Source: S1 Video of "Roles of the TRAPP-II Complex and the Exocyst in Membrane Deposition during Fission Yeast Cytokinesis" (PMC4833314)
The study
The authors use live imaging, photobleaching, mutants and electron microscopy in the rod-shaped yeast Schizosaccharomyces pombe to ask where and when membrane is added and removed at the division site, and which transport and tethering factors take part.

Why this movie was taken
It tracks a secretory marker in living cells at three stages of cytokinesis. Top row: GFP-Syb1, a v-SNARE labelling post-Golgi secretory vesicles and possibly other secretory compartments. Bottom row: the same cells with Rlc1-tdTomato, a myosin light chain marking the contractile ring, shown to stage each cell at the start. Columns, in caption order: left, ring maturation (ring compact, not yet constricting); middle, ring constriction; right, septum maturation (ring already disassembled, cells not yet separated). Both channels are greyscale. Single middle focal plane; Syb1 at 3 frames per second for 1 min, played at 6 fps. The Rlc1 images may not update. No drug or mutation is stated. No clock or scale bar; camera pixel 144 nm, but the movie may be rescaled.

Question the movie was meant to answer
How do Syb1-labelled puncta move in dividing cells, where do they go, and does this differ between stages?

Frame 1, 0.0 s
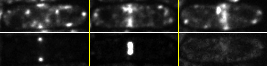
These are three dividing fission yeast cells, each seen in one middle plane that cuts the contractile ring at two points. Division here needs more than actomyosin constriction: new plasma membrane and the enzymes that build the septum must arrive as the furrow closes. Secretory vesicles leave the trans-Golgi and, in other fission yeast work, travel on actin cables with myosin V or on microtubules, then are tethered by exocyst or TRAPP-II before SNAREs such as Syb1 drive fusion. Syb1 is recycled by endocytosis, so large, bright puncta may be Golgi or endosomes rather than single vesicles.

In the maturing cell, Rlc1 marks an open ring at opposite cortical points; Syb1 already sits near both, but many puncta are scattered through the cytoplasm and along the cortex. In the constricting cell, the two Rlc1 points have closed into a short bar, and Syb1 lines the ingressing furrow from both sides with a dimmer gap at the centre. In the septating cell the ring is gone, and Syb1 spans the whole division plane, with a large compartment beside it; puncta remain at the old tips. Syb1 is thus more concentrated at the division plane in the two later-stage cells. Its direction of travel needs the coming frames.

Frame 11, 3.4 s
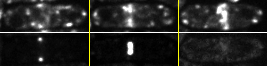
Over these three seconds the larger Syb1 compartments are mostly dwelling in place, while the clearest rearrangement is at the septum of the septating cell. There, the large compartment, at first distinct, comes to look continuous with the septum within about 1.5 s. This is probably a Golgi or endosomal compartment shifting against the division plane or into focus. Fusion with the plasma membrane is possible but not shown, because touching and merging look alike at this resolution. The septum also brightens by about 10% in the first 2 s, but so do the whole cell and its old tips, so this is more likely a settling of focus or illumination than local recruitment.

In the same cell, a cortical punctum away from the septum extends a faint tail inward, toward the large compartment, but does not leave. This may be a tubule or carriers on a track.

The constricting cell keeps Syb1 on both sides of the furrow while its tip puncta rearrange locally. In the maturing cell, some interior puncta dim and others stay near the ring and cortex, with no clear net flow toward the division site. Rlc1 is unchanged, probably a still image, so it says nothing about ring dynamics.

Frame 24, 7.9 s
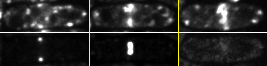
The maturing cell keeps exchanging or rearranging Syb1 membrane around the ring without yet building a continuous band across the division plane. The compartment beside one ring point holds its position throughout, and an arc of Syb1 briefly bridges it to the neighbouring cortical punctum at about 4.8 s. The two remain separate afterward, so this could be a tubule or a stream of small carriers, but not lasting fusion. Deeper in the cell, a punctum blurs and sharpens twice with little net travel, probably moving through the focal plane or changing shape. Another resolves into two close spots near 7.2 s, either by division or by a second compartment arriving.

In the septating cell, a faint diagonal streak joins the punctum on the side cortex to the large compartment at the septum, and it persists to the end of this interval. It may be carriers on a cytoskeletal track or a tubule drawn from the punctum, though its direction cannot be read. In the constricting cell, another faint oblique streak runs through the cytoplasm toward a punctum near one tip at 7.5-7.9 s, brief enough to be carriers passing along a track. Syb1 persists on the septum and on both sides of the constricting furrow, suggesting that these are sustained membrane pools.

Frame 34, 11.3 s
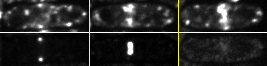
The maturing cell's clearest change is a bright interior Syb1 compartment that loses its compact form within about a second, without travelling to the ring. It is sharpest at 8.6-8.9 s, when a faint tail links it to a compartment nearer the opposite cortex. By 9.6-10.3 s it has spread into a broad patch, and then it fades to haze. It could be a Golgi or endosomal element leaving the focal plane or breaking into small carriers. Fusion with the plasma membrane is an unlikely explanation because it lies deep in the cytoplasm.

The partner compartment lengthens and resolves into two spots by 9.6 s, both dimmer at the end; fission and a second compartment coming into focus remain equally possible. The compartment beside the ring stays anchored while its cortical neighbour becomes diffuse, so residence is longer next to the ring here.

The two later cells keep their division-site pools. The furrow's central gap persists in the constricting cell, while tip puncta only jostle locally.

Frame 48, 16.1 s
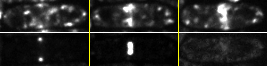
The maturing cell rebuilds a Syb1 compartment in the cytoplasm between the ring and one tip, yet little of this membrane visibly reaches the division plane. Two small elements sharpen there by 13.0 s, draw together into a broader patch by 14.4 s, then become a bright, elongated body. At 15.4 s its tail curves around a dark, Syb1-excluding region only about 0.9 µm across. That is less than half the width of the large dark region nearer the tip, which is probably a daughter nucleus, so the small one is more likely a vacuole. Golgi or endosomal elements could be clustering or fusing, but a single tubular compartment tilting into the focal plane would look similar.

Beside the ring, the anchored compartment still holds its place. Its cortical neighbour, diffuse earlier, becomes compact again by about 13 s, then spreads inward from about 14.7 s. Its earlier blurring was therefore not permanent loss, and repeated reshaping or focal movement fits better than one-way delivery.

In the septating cell, a small lobe of Syb1 sharpens against the septum on the other daughter side from about 12.7 s, opposite the large compartment, and the diagonal streak to the side-cortex punctum remains. The brightest parts of the septum and furrow pools are clipped in the display, so any ongoing gain or loss of vesicles within them is not resolved here.

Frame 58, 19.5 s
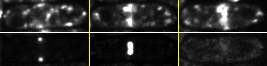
The maturing cell reshapes its interior Syb1 membrane again, concentrating it beside the small dark, probably vacuolar, region rather than at the ring. The elongated body near that region becomes diffuse by 17.1 s, while the dim spot at its inner end sharpens into a compact punctum by 17.8 s. The punctum brightens and lengthens, and by 19.5 s it almost rejoins the body as a beaded chain. Membrane may be flowing along a Golgi or endosomal tubule, but a tilted tubule shifting through focus would look similar.

A hazy patch near one ring point fades without the anchored compartment there clearly brightening, so local delivery is not shown. On the other side of the ring, a long-lived interior punctum stretches and dims from 18.9 s.

In the septating cell, the faint diagonal streak between the side-cortex punctum and the large compartment stays in place and is especially clear around 17.5-18.9 s. Its persistence along one line for more than ten seconds favours a standing track or tubule over the passage of a single carrier, though direction remains unreadable. Both later-stage division-site pools persist.

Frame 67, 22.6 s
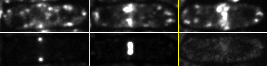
The maturing cell loosens the beaded Syb1 chain beside the small dark, probably vacuolar, region instead of consolidating it. Its inner element is bright until about 20.6 s, broadens and turns sideways by 21.3 s, then fades to a lobed haze in the same place by 22.6 s. Its outer neighbour becomes compact and bright over the same period. Membrane could have passed between them, but tilting or movement through focus fits equally well; no discrete carrier is seen crossing to the ring.

On the other side of the ring, an elongated compartment first concentrates at one end, then resolves into two spots by 21.3 s, and both later dim. The tip-facing spot creeps about half a micrometre toward the old tip, away from the ring. This could be fission or two touching elements separating. The ring-associated compartment outlasts these changes, with a fluctuating haze beside it that may include unresolved small vesicles.

In the septating cell, the large compartment beside the septum regains separate lobes by 22.6 s, which favours close apposition over complete merger. The constricting cell keeps Syb1 on both sides of its furrow.

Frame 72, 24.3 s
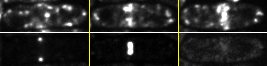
The maturing cell gathers Syb1 membrane back into a compact compartment in mid-cytoplasm, just to one side of the ring plane. The lobed haze left from the beaded chain sharpens from about 23.3 s and is a bright, round punctum by 24.0-24.3 s. Its thin tail, pointing across the cell, stays in place and weakens at the end. A Golgi or endosomal element moving back into focus is the simplest explanation; membrane drawn in from the tubule or clustering of small carriers could add to it. The punctum barely moves and lies far from the cortex, so this is not visible delivery to the furrow.

The chain's outer element behaves differently. It sits nearer the cortex, and at 24.0-24.3 s it stretches into a short rod pointing toward the cortical Syb1 at the nearby ring point, as a tubule or a carrier entering a track would.

At the opposite ring point, the ring-associated compartment dims and spreads sideways from about 23.7 s but keeps its place, so its anchoring outlasts its shape changes. The constricting cell's tip puncta rearrange locally, and both later-stage division-site pools persist.

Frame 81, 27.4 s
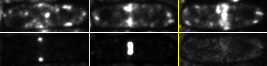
The maturing cell joins one ring point to its interior Syb1 membrane by a continuous bridge. From 24.7 to about 26.1 s, the outer element of the former chain is drawn out into an arc that reaches the cortical Syb1 at that ring point, then thins and fades by 27.4 s. A tubule, or carriers strung along a cytoskeletal track, would fit. The cortical pool does not brighten meanwhile, so a connection is seen but delivery is not.

The mid-cytoplasmic compartment stays bright and almost still, becoming slightly elongated by 26.7-27.4 s. Its tail fades and returns repeatedly, which fits a flexible tubule wavering through the focal plane.

At the opposite ring point, nearby haze condenses into a small, dim punctum by 26.1 s, then stretches obliquely without reaching the ring. The ring-associated compartment is compact again from 24.7 s, so its earlier spreading was reversible, while its cortical neighbour gradually dims.

In the constricting cell, an oblique streak runs from one furrow pool toward the side cortex at about 25.0-26.7 s, another candidate track or tubule, and Syb1 across the gap is faint. In the septating cell, the large compartment keeps a dark cleft between itself and the septum, again favouring apposition over full merger.

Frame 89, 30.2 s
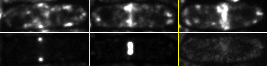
The maturing cell abruptly loses its compact mid-cytoplasmic Syb1 compartment. After staying bright and nearly still through 29.1 s, the punctum is dim and stretched across the cell by 29.8 s, and it is a diffuse patch in the same place at 30.2 s. This repeats the behaviour near 9-10 s: long residence, then loss of the compact form in under a second without travel. A Golgi or endosomal element tipping out of focus is the simplest cause; fragmentation into small carriers is possible. At the nearer ring point, a second spot begins to sharpen beside the cortical Syb1 at 29.8-30.2 s, but no carrier visibly crosses between them, so the timing alone does not show delivery.

In the septating cell, the punctum on the side cortex, which until now only crept toward the division plane, starts to move toward the septum after about 28.8 s and covers roughly 0.3 µm by 30.2 s. The large compartment stays separated from the septum by its cleft.

In the constricting cell, the thin Syb1 line across the central gap recovers from a dip at 25-28 s to its earlier strength. It could be vesicles within the ring opening or furrow membrane above and below the focal plane, and it need not mean closure.

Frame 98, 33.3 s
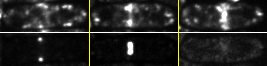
The septating cell brings a Syb1 punctum to its septum, the clearest directed transit so far. The side-cortex punctum that had begun to move speeds up, stretches into a short streak by 31.5 s and joins the septum by about 31.9-32.2 s, leaving a shoulder on it. It covers about 1 µm in 2 s, reaching roughly 0.7 µm/s, which suits motor-driven transport better than diffusion, though neither track nor motor is labelled. Arrival is seen; docking and membrane fusion cannot be told apart. The faint diagonal streak that had linked this punctum to the large compartment is gone. The large compartment reappears as an oblique lobe against the septum, and on the other daughter side a faint streak extends from the septum along the side cortex.

The maturing cell gains Syb1 at one ring point, where the cortical pool lengthens and brightens from 30.2 s and a second spot sits just inward of it. No carrier is seen arriving, so recruitment and a shift into focus both remain possible. Its mid-cytoplasmic compartment re-forms in place, is most compact by 32.2 s, then drops to haze by 33.3 s, which favours an element tilting through focus. The constricting cell keeps both furrow pools and a faint line between them.

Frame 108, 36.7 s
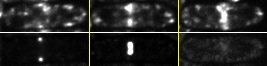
The maturing cell gathers Syb1 membrane just inside one ring point, closer to the division site than most of its earlier interior rearrangements. Through 35.0 s a small, discrete spot sits against the cortical Syb1 there, with loose haze below it forming part of a faint column across the cell. The column runs beside a small dark region, probably a vacuole. Around the spot the haze brightens in place from about 35.7 s and becomes a bright, lobed patch by 36.7 s, touching the cortical Syb1 at the ring. Small carriers may be clustering there, or a Golgi or endosomal element may be coming into focus. No punctum is seen travelling in, and contact with the cortical pool does not show fusion. A smaller spot sharpens in the same column nearer the opposite ring point, so the column may hold many unresolved carriers.

Meanwhile, an elongated compartment near the side cortex, well away from the ring, barely moves, so residence is not exclusive to the ring. The furrow and septum pools in the later cells persist without clear net change.

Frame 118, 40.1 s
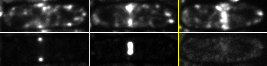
The maturing cell condenses a Syb1 compartment near the side cortex, away from the ring, by losing its ring-facing end. The compartment is elongated until about 37.7 s. That end then dims into a separate faint lobe by 38.4-39.1 s and is nearly gone by 40.1 s, leaving a round punctum that has barely moved. A Golgi or endosomal tubule could have retracted, tilted out of focus or shed small carriers. No discrete carrier can be followed from it to the ring, so the loss is not evidence of delivery.

The patch gathered inside the ring point stays bright until about 38.4 s, then becomes smaller and less uniform. By 40.1 s an oblique, beaded trail extends from it into the cytoplasm. Carriers on a track or a tubule would fit, but the direction of movement is unreadable.

In the septating cell, a new punctum brightens on the side cortex, and by 39.8-40.1 s a faint curved streak again joins it to the large compartment at the septum, close to the earlier route. A recurring route fits a cytoskeletal track or a tubule growing from each such compartment. In the constricting cell, puncta at one tip fade to haze while those at the other stay bright, and both furrow pools persist.

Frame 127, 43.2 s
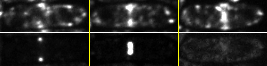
The maturing cell now has paired Syb1 compartments at both ring points, and one pair reorganises in a way that could include transfer toward the cortex. At the point opposite last interval's beaded trail, loose haze draws into an inward-pointing streak by 41.1 s, then a compact punctum by 41.8 s. It stays beside the cortical Syb1 through 43.2 s without merging. Carriers clustering or a Golgi or endosomal element entering focus could explain it, and lasting separation fits docking or apposition better than fusion.

At the other ring point, the trail fades while the inner compartment stays compact until 42.5 s. By 43.2 s it has split into dimmer inner spots, and the cortical Syb1 beside it is larger and about 17% brighter. This is a better candidate for local transfer than earlier losses, but a compartment shifting toward the cortex or through focus would look the same, and it rests on one frame.

In the septating cell, the curved streak from the side-cortex punctum to the large compartment stays visible to about 42.9 s, so the route lasts for seconds. The furrow and septum pools in the later cells persist.

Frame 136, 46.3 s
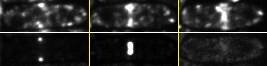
The maturing cell's possible transfer at one ring point stays open. The cortical Syb1 there holds its gain, about a tenth above its level before 43 s, and the inner membrane beside it is about half gone by 46.3 s, as partial transfer would predict. Yet much of that inner membrane reappears deeper in the cytoplasm as a bright, curved body at 43.9 s, so it did not simply empty into the cortex. The body then shrinks to one oblique spot and fades by 45.9-46.3 s. Partial coalescence with the cortical pool, a tubule bending through focus, or carriers clustering and dispersing would all fit. At the other ring point the paired compartments stay separate for another three seconds, strengthening the case for docking or apposition.

Near the side cortex, away from the ring, a bright punctum extends a faint, beaded tail toward the division site at 43.9 s. The tail shortens to a second punctum beside it by 45.3 s. This could be a tubule retracting or carriers gathering next to a Golgi or endosomal element, and nothing is seen reaching the ring. The punctum on the opposite side cortex becomes diffuse from 45.9 s.

The furrow and septum pools in the later cells persist.

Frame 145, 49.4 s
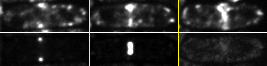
The maturing cell nearly loses one of its paired Syb1 compartments at a ring point. The inner punctum stays separate from the cortical one until about 48 s, weakens by 48.7 s, and by 49.4 s only a faint shoulder remains beside a compact cortical punctum. Merging could give this result, but so would dispersal or loss of focus, since the cortical punctum shows no decisive gain. Along the opposite side, the punctum that had become diffuse is compact again by 48.3 s, with smaller puncta between it and the other ring point; none is seen reaching the ring.

In the septating cell, a side-cortex punctum stretches inward from 47.3 s and fades to haze without reaching the septum. From 48.0 s, faint Syb1 membrane bulges from the septum near one edge, and a spot sharpens on the other side near the opposite edge by 49.4 s. Carriers or tubules could be gathering on both daughter sides.

In the constricting cell, one furrow pool narrows while an interior punctum brightens nearby and shifts about 0.4 µm toward it; no transfer between them is visible.

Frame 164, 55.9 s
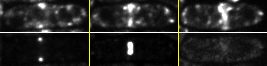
The maturing cell gathers Syb1 membrane again just inside a ring point, then disperses it without leaving the cortical pool larger. From the faint shoulder there, an arc of haze extends inward by 51.4 s and resolves into two puncta by 52.8 s. These blur into haze around the cortical punctum by 54.9 s and fade by 55.9 s, when that punctum is smaller. Carriers could be clustering and fusing while endocytosis offsets the gain, but a tubule or endosome moving through focus fits equally well. Deeper in the cell, a small punctum sharpens beside the large, presumed nuclear, dark region from 53.8 s and stays nearly still.

In the constricting cell, a punctum bulges from one furrow pool on one daughter side from about 52.8 s and becomes partly distinct by 55.9 s, when a fainter one lies on the other side. A compartment that overlapped the pool may be separating from it, or carriers may be gathering there.

In the septating cell, the lobe on the daughter side opposite the large compartment becomes compact by 51.4 s, with a dark cleft between it and the septum, which favours apposition. Near the other edge, a streak from the septum at about 53.5 s condenses into a spot against it by 55.5 s. Syb1 still spans the septum.

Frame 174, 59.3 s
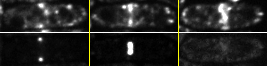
The constricting cell moves a Syb1 punctum out of one old tip and along the side cortex toward the division plane. It leaves the tip's compartments at about 55.9 s and covers roughly 1 µm by 56.9 s, near 0.8 µm/s, a speed that suits motor-driven transport. It then pauses in the cytoplasm between tip and furrow and fades from 58.3 s without reaching the furrow. This is directed movement, but not delivery. Meanwhile one furrow pool resolves into a narrow bar with a bright punctum set apart from it by 57.6 s, so that punctum was apposed to the furrow membrane rather than merged with it. At the other pool an oblique streak strengthens and persists, its direction unreadable.

The maturing cell gathers Syb1 membrane just inward of one ring point yet again. Haze there becomes a streak by 57.6 s and a compact punctum by 59.3 s, with a faint oblique link toward the cortical Syb1. It brightens almost in place, so carriers clustering or an element entering focus fits better than one vesicle travelling in.

The septating cell keeps its septum-wide pool with compact lobes on both daughter sides. Over this minute most visible compartments dwell and reshape; directed runs are few, and no fusion is resolved.

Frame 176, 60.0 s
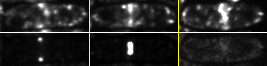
The maturing cell keeps its newly gathered Syb1 compartment just inside the ring point for the last 0.7 s. The oblique link to the cortical Syb1 is slightly fuller by 60.0 s, yet the two bodies remain distinct, so close apposition or a short tubule fits better than completed fusion.

Along the opposite side cortex, away from the ring, an elongated compartment resolves into a bright outer body and a dimmer ring-facing spot at 60.0 s. This resembles the loss of a ring-facing end near 38-40 s, and could be a tubule dividing, carriers separating or a bend leaving focus. It rests on one frame, and nothing is seen reaching the ring. The punctum beside the presumed nucleus dims in place, probably drifting out of focus.

The constricting cell's streak beside the furrow persists but becomes lumpier, which suits clustered carriers or a beaded tubule. The septating cell's septum-wide pool is unchanged.

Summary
Fission yeast divides by adding membrane and septum-building enzymes behind the closing actomyosin ring. Syb1 marks the secretory membrane that feeds this, and also the endosomal or late Golgi compartments through which it recycles (PMC7265315). In the maturing cell, Syb1 sat near both ring points from 0 s, but much of it stayed in interior and cortical compartments. These mostly dwelt, stretched, faded and re-formed in place (9-10, 13-24, 29-33 s). One ring point was bridged to interior membrane at 24.7-26.1 s, and its cortical pool then grew by about 70% between 25-28 and 43-46 s, although a shift in focus could contribute. Membrane also gathered just inside one ring point or the other (36.7, 41.8, 52.8, 59.3 s), without resolved fusion. The constricting cell kept Syb1 on both sides of its furrow, with a thin line across the gap that dipped at 25-28 s and recovered. The septating cell kept Syb1 across the division plane, with compartments apposed to it on one and later both daughter sides (22.6, 51.4 s). Sustained pools fit balanced delivery and removal. In a companion movie, Syb1 returned to the bleached division planes of constricting cells within two minutes, so supply does continue at that stage.

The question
Partly answered. Syb1's location differs by stage: about 30% of the cell's signal lay within 1 µm of the division plane during maturation, and about half in the two later cells, where the brightest parts are clipped. Most visible puncta, especially the large ones, dwell or reshape rather than travel. Two made clear directed runs toward the division plane. In the septating cell, a side-cortex punctum reached the septum at about 32 s, at up to 0.7 µm/s. In the constricting cell, one left an old tip at about 0.8 µm/s but faded before the furrow (55.9-58.6 s). Persistent streaks, mainly from side-cortex puncta to the septum (to about 23 s, and again 40-43 s), suggest tracks or tubules. No fusion was resolved. One cell per stage, one focal plane and three frames per second leave routes, rates, and whether motion differs by stage, unresolved.

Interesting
1. Syb1 in the constricting cell extends outward beyond the Rlc1 bar to the cell edge (0.0 s). Membrane may therefore be added or retained behind the ring, not only at it. The location is fairly sure, though Rlc1 is a still image; active insertion is a guess. Other work places TRAPP-II along the whole furrow and exocyst mainly at the rim (PMC12574955). Bleaching the rim and leading edge separately, in mutants of each tether, would test it.

2. A side-cortex punctum in the septating cell kept a streak to the septum, then moved to the septum itself (28.8-32.2 s). Whole compartments, not only small vesicles, may thus be brought to the division site. The arrival is fairly sure; fusion and cargo are unknown. Fast volumetric imaging with endosome and Golgi markers, in myosin V and microtubule mutants, would discriminate.

3. Puncta persist at the old tips in both later-stage cells, and one left a tip toward the division plane. Tips may therefore hold recycling membrane that can be redirected during division. The persistence is fairly sure, its function unknown. Photoconverting Syb1 at the tips would show whether it reaches the furrow.

